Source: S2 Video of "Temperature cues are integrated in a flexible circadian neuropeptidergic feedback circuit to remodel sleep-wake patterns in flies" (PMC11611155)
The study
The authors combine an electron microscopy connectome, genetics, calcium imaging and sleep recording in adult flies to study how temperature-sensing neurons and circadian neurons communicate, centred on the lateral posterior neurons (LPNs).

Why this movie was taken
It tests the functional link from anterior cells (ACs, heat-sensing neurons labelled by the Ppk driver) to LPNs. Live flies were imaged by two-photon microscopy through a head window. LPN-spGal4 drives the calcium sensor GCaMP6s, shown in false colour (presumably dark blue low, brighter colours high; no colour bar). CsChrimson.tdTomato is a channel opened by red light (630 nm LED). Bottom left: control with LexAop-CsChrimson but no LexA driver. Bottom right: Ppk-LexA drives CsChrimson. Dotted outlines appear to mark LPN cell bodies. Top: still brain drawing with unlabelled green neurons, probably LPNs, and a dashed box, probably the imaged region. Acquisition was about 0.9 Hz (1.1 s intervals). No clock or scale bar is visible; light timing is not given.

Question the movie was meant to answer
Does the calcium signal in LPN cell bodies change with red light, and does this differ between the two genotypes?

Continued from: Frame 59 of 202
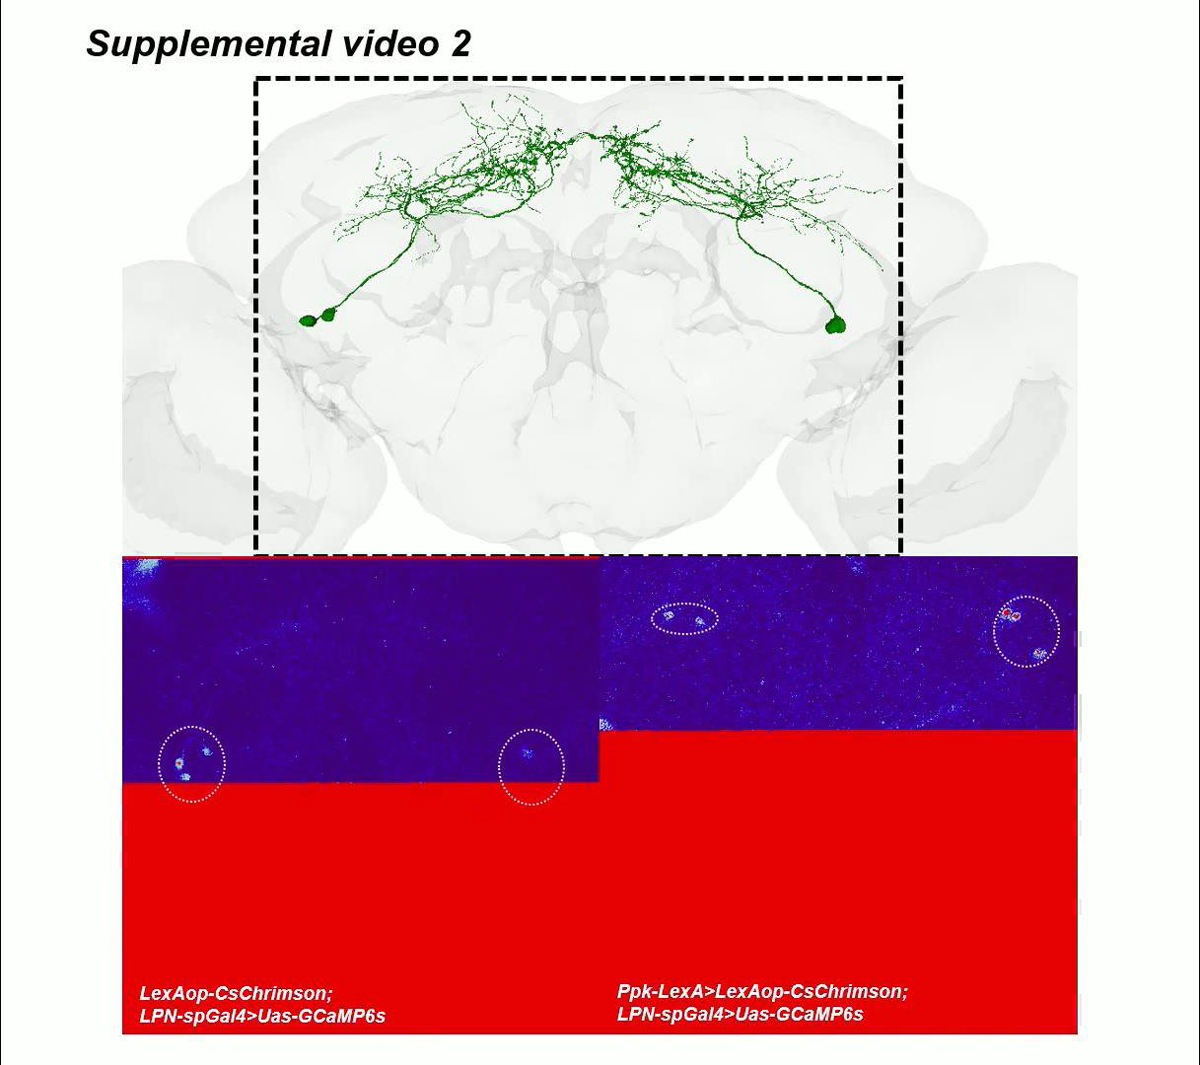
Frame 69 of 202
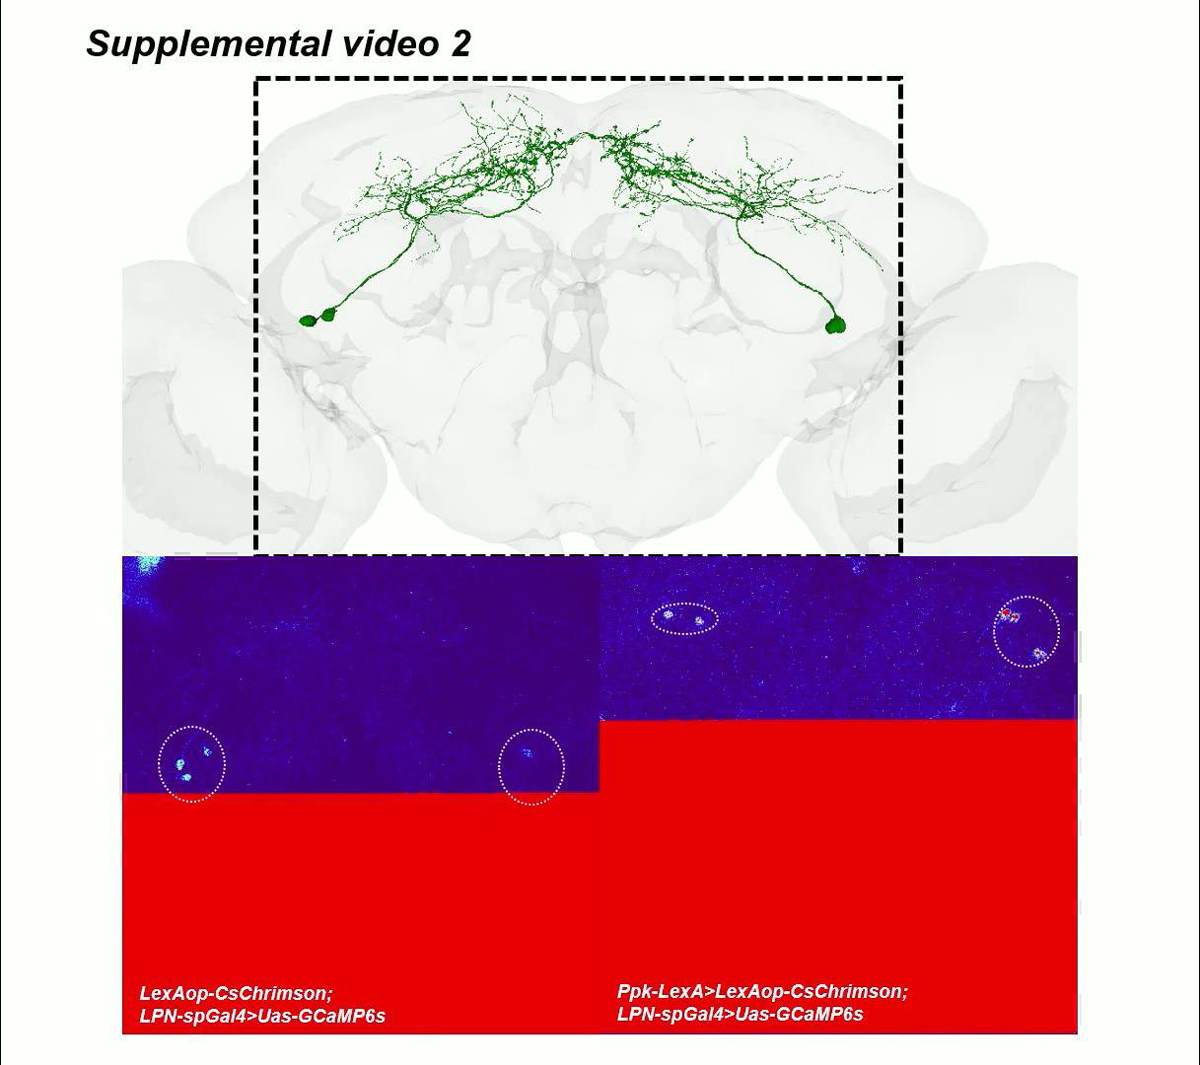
The control LPNs keep most of their brightening under red light. The soma that neared the top of the GCaMP6s scale loses its hot core but stays about as bright overall, one neighbour falls back part of the way, and the third cell and the lone opposite soma remain above their pre-light levels. This is therefore not a one-acquisition flicker, and a visual response, leaky channel or an effect of the lamp on detection remains open.

In the Ppk-LexA fly, the two neighbouring somata still have cores at the top of the scale. Their companion and the opposite pair change little. The LED bands persist, so ACs are probably still being driven, now for about 2 to 3 s. Sustained high signal in two LPNs fits weak or uneven AC excitation, but those cells began near saturation, and the control is changing at the same time.

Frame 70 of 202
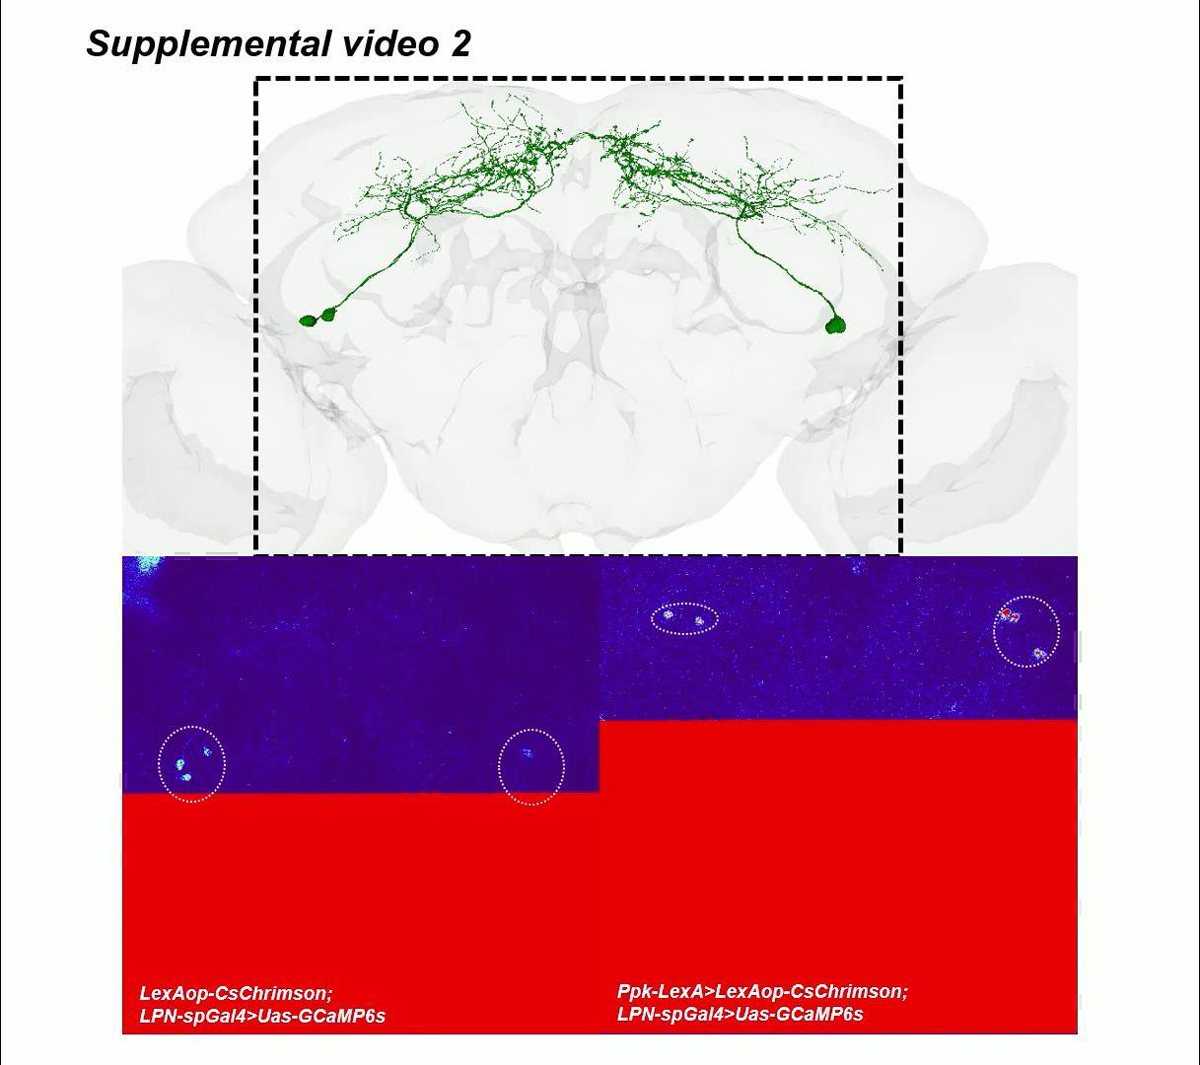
The LPNs give no new information here, because this frame repeats the acquisition of the previous one. The two neighbouring Ppk-LexA somata near the top of the GCaMP6s scale, their companion, the opposite pair and the control cells all keep the same levels. The somata lie in the part of the scan free of LED light, so the lamp is not directly masking a change.

The LPNs have so far had only about 2 to 3 s under AC drive, spread over three acquisitions. That is long enough for fast synaptic excitation to show, but short for a slow, peptide-like response to develop.

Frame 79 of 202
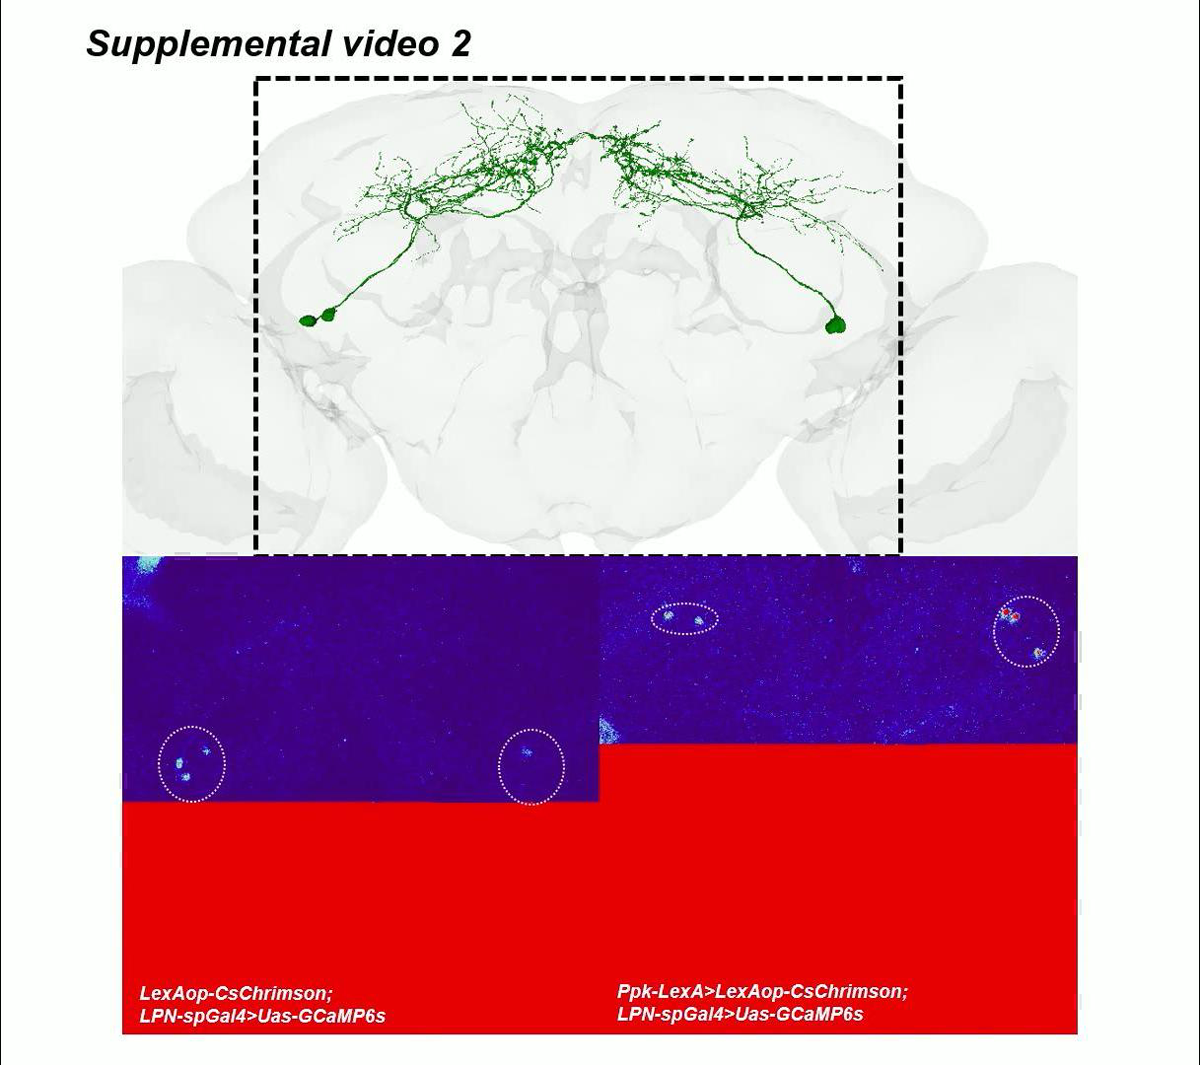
LPNs still do not separate cleanly by genotype. In the Ppk-LexA fly, one of the two neighbouring somata looks more filled with top-of-scale signal, but the extent of its core does not consistently grow, and their companion and the opposite pair stay near earlier levels. In the control, the lone soma that had been barely visible reaches its brightest level so far, more than twice its pre-light level, while the group of three eases slightly.

The control cell's gain cannot come from driven ACs if the channel is absent without LexA. It could be visual input, for which indirect routes to the clock network are described (PMC11621569), leaky channel, or extra light added to a dim cell. The nearby background does not rise, which argues against a uniform addition of lamp light, although a display floor could hide a small one. AC excitation of the two bright Ppk-LexA LPNs remains possible, but a response to the red light itself must be weighed equally.

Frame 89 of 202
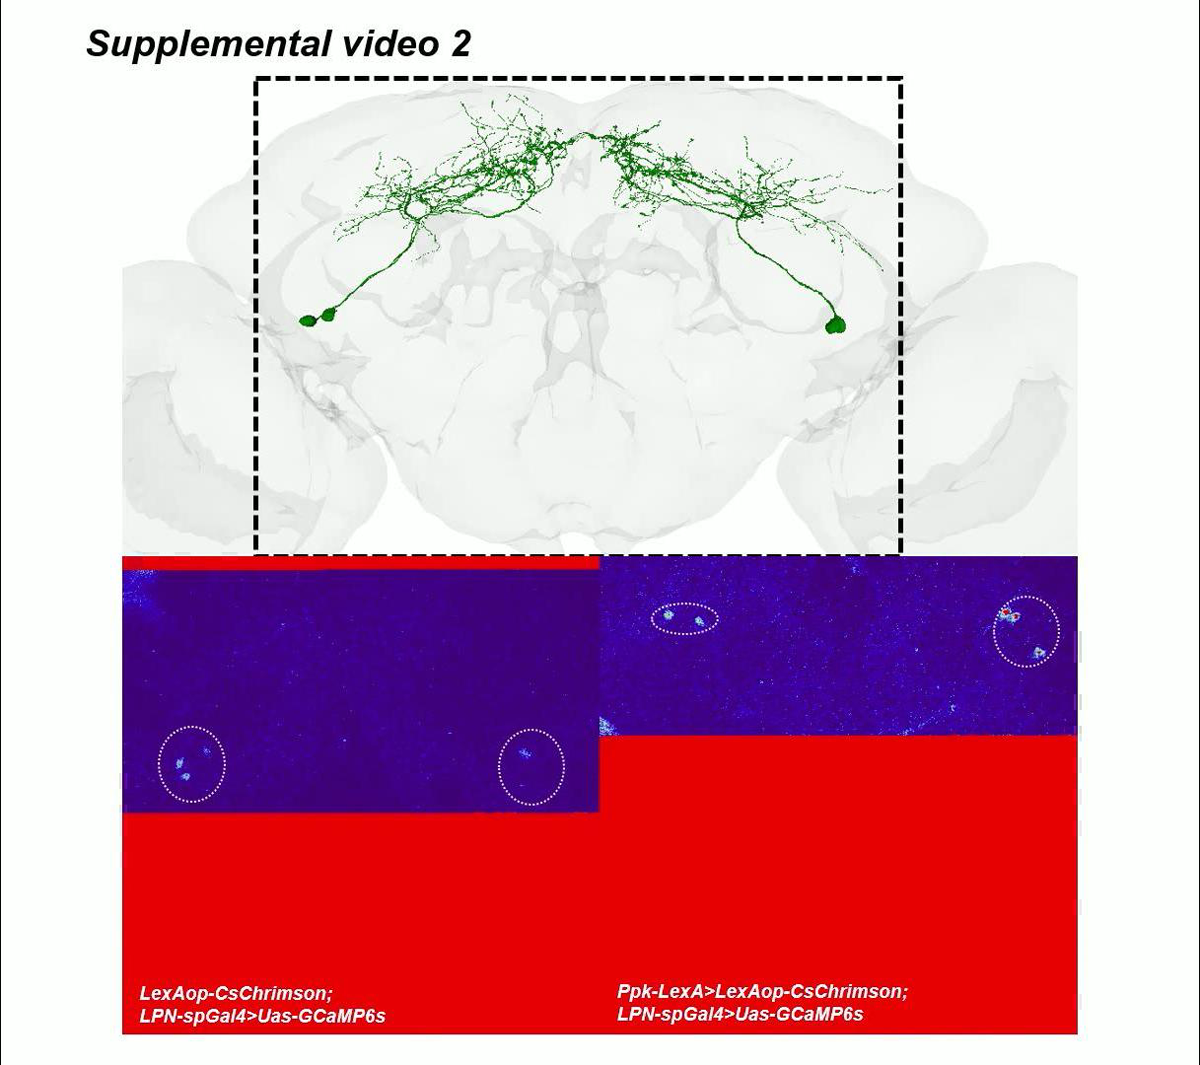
The LPNs of the Ppk-LexA fly hold their signal while the LED bands indicate that ACs are still being driven. The two neighbouring somata keep cores near the top of the scale, though one core is smaller, and their companion and the opposite pair stay close to their previous levels. No build-up is visible over five lit acquisitions, about 5 s.

The control LPNs now diverge. The group of three falls back to about or just below its pre-light levels, so its earlier gain was transient. The lone cell opposite stays at its raised level, about three times its pre-light average on the display. One control LPN has thus been brighter throughout the light, so a sustained rise is not confined to the Ppk-LexA genotype, and AC excitation of LPNs is still not shown.

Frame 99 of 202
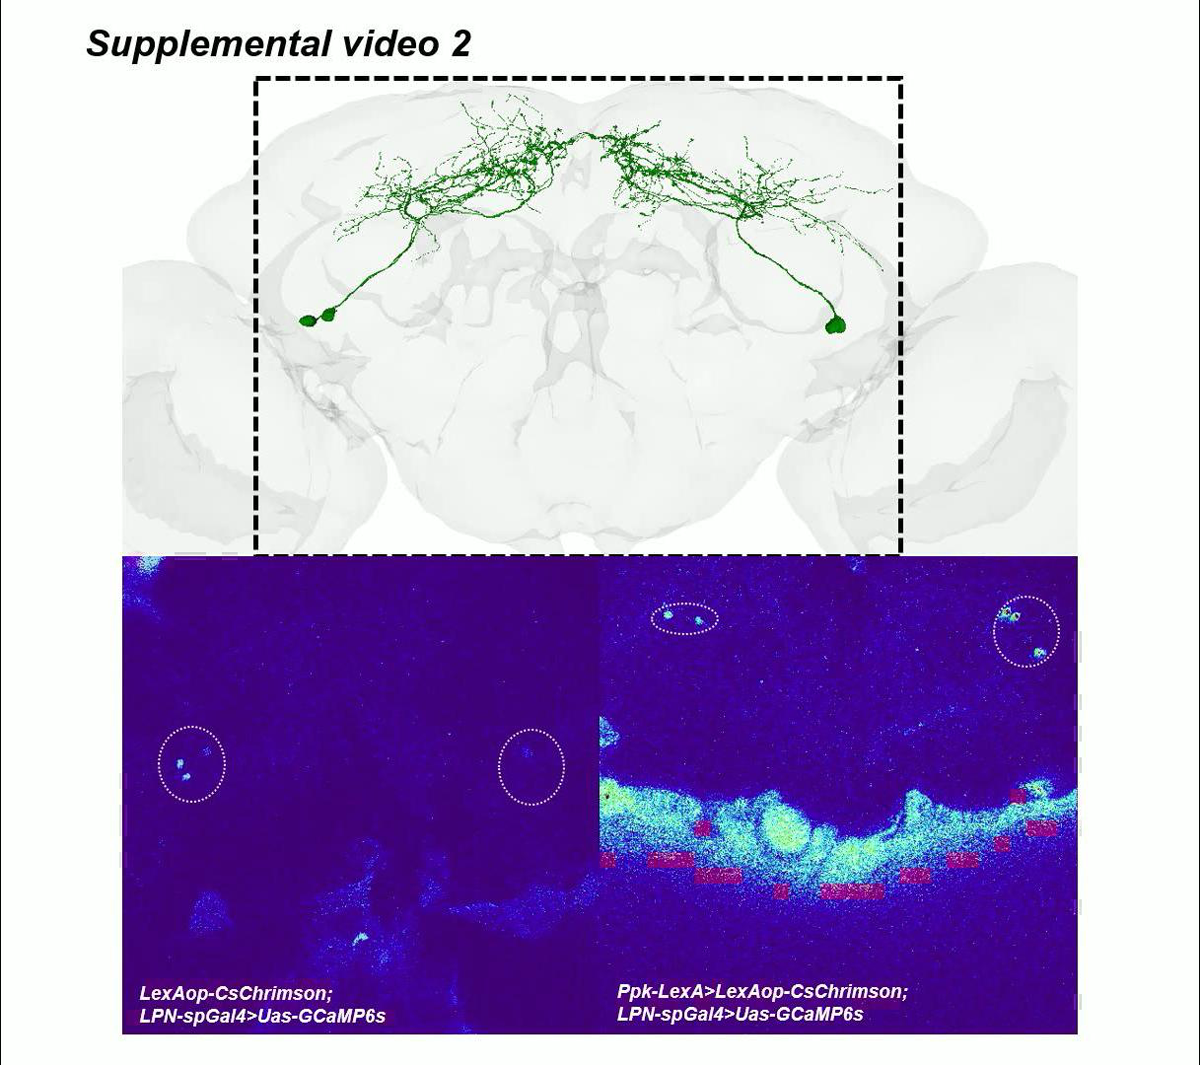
The red light has gone off since the previous frame, as the lamp bands are absent, so CsChrimson should be closing and ACs should be losing their imposed drive. In the Ppk-LexA fly, the two neighbouring LPN somata no longer show cores at the top of the GCaMP6s scale, and their ring-like look returns. Their companion and the opposite pair change little. In the control, the lone soma drops sharply to below its pre-light level, while the group of three holds.

Cells in both flies therefore change with the lamp. The fall in the two Ppk-LexA somata fits AC excitation of some LPNs, but part of it is display: the palette recovers in every soma at once, and their overall brightness hardly alters. The background does not darken in either fly, so a uniform loss of stray light is not supported. A response to light itself could explain the control cell, and might contribute in the Ppk-LexA fly too.

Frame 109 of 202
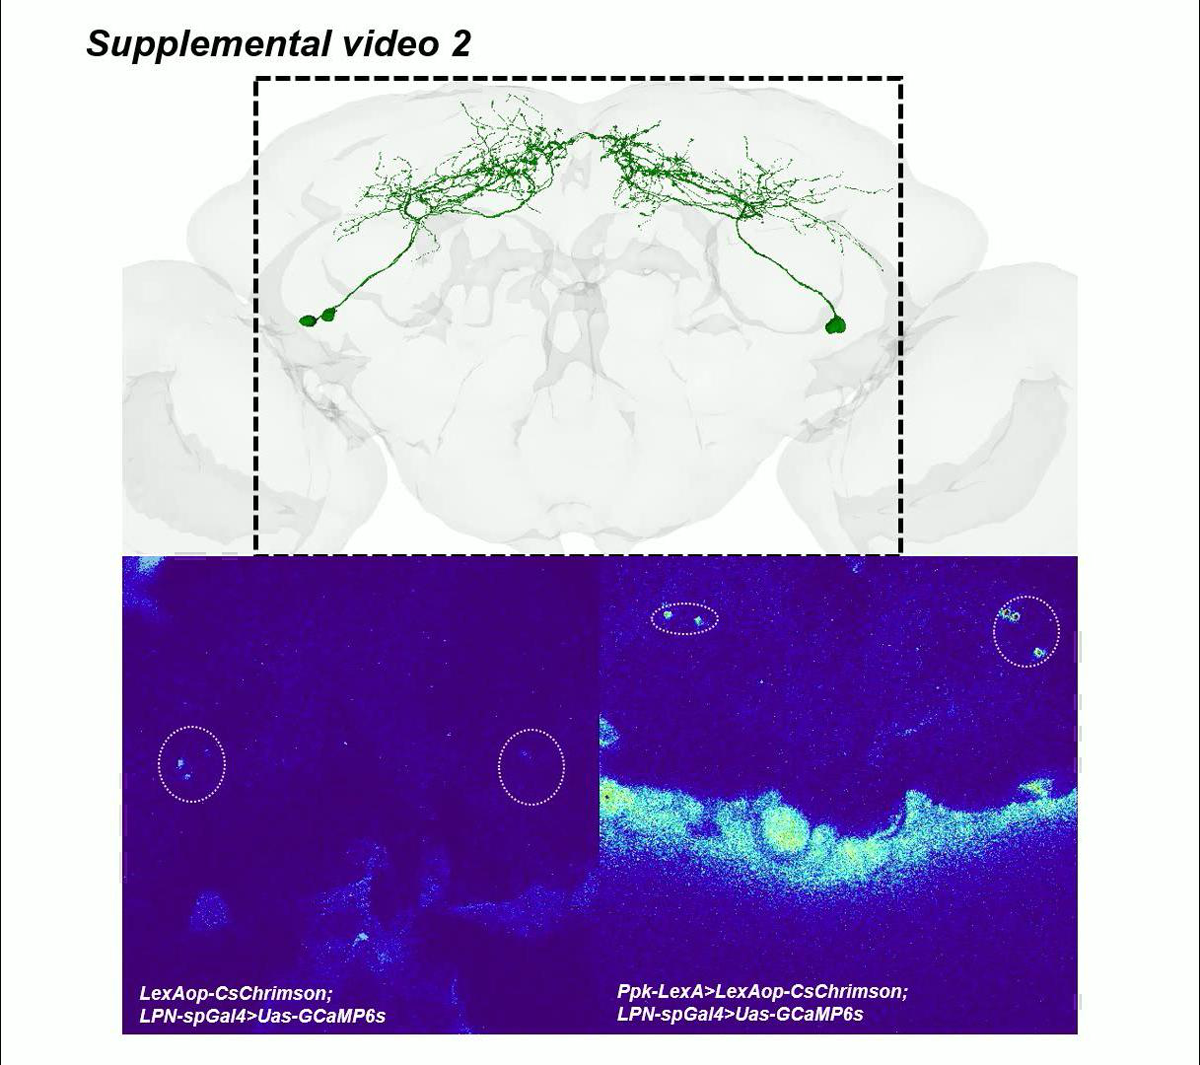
The control LPNs fall further in the first second or so after the light. All three cells of the group dim, two of them to less than half, and the lone cell opposite is almost lost. Tissue elsewhere in that brain and the bright band in the Ppk-LexA fly keep their brightness, and neither brain visibly shifts, so a general drift in focus or signal is not an obvious cause. Falling calcium after a light-evoked or spontaneous gain is possible, as is movement limited to these cells.

The LPNs of the Ppk-LexA fly stay ring-like with AC drive removed. One of the two neighbours dims somewhat, and the other, their companion and the opposite pair stay close to their previous levels. Because their brightest signal is not displayed reliably, neither a rapid clearing of calcium nor a short tail can be read from these two cells.

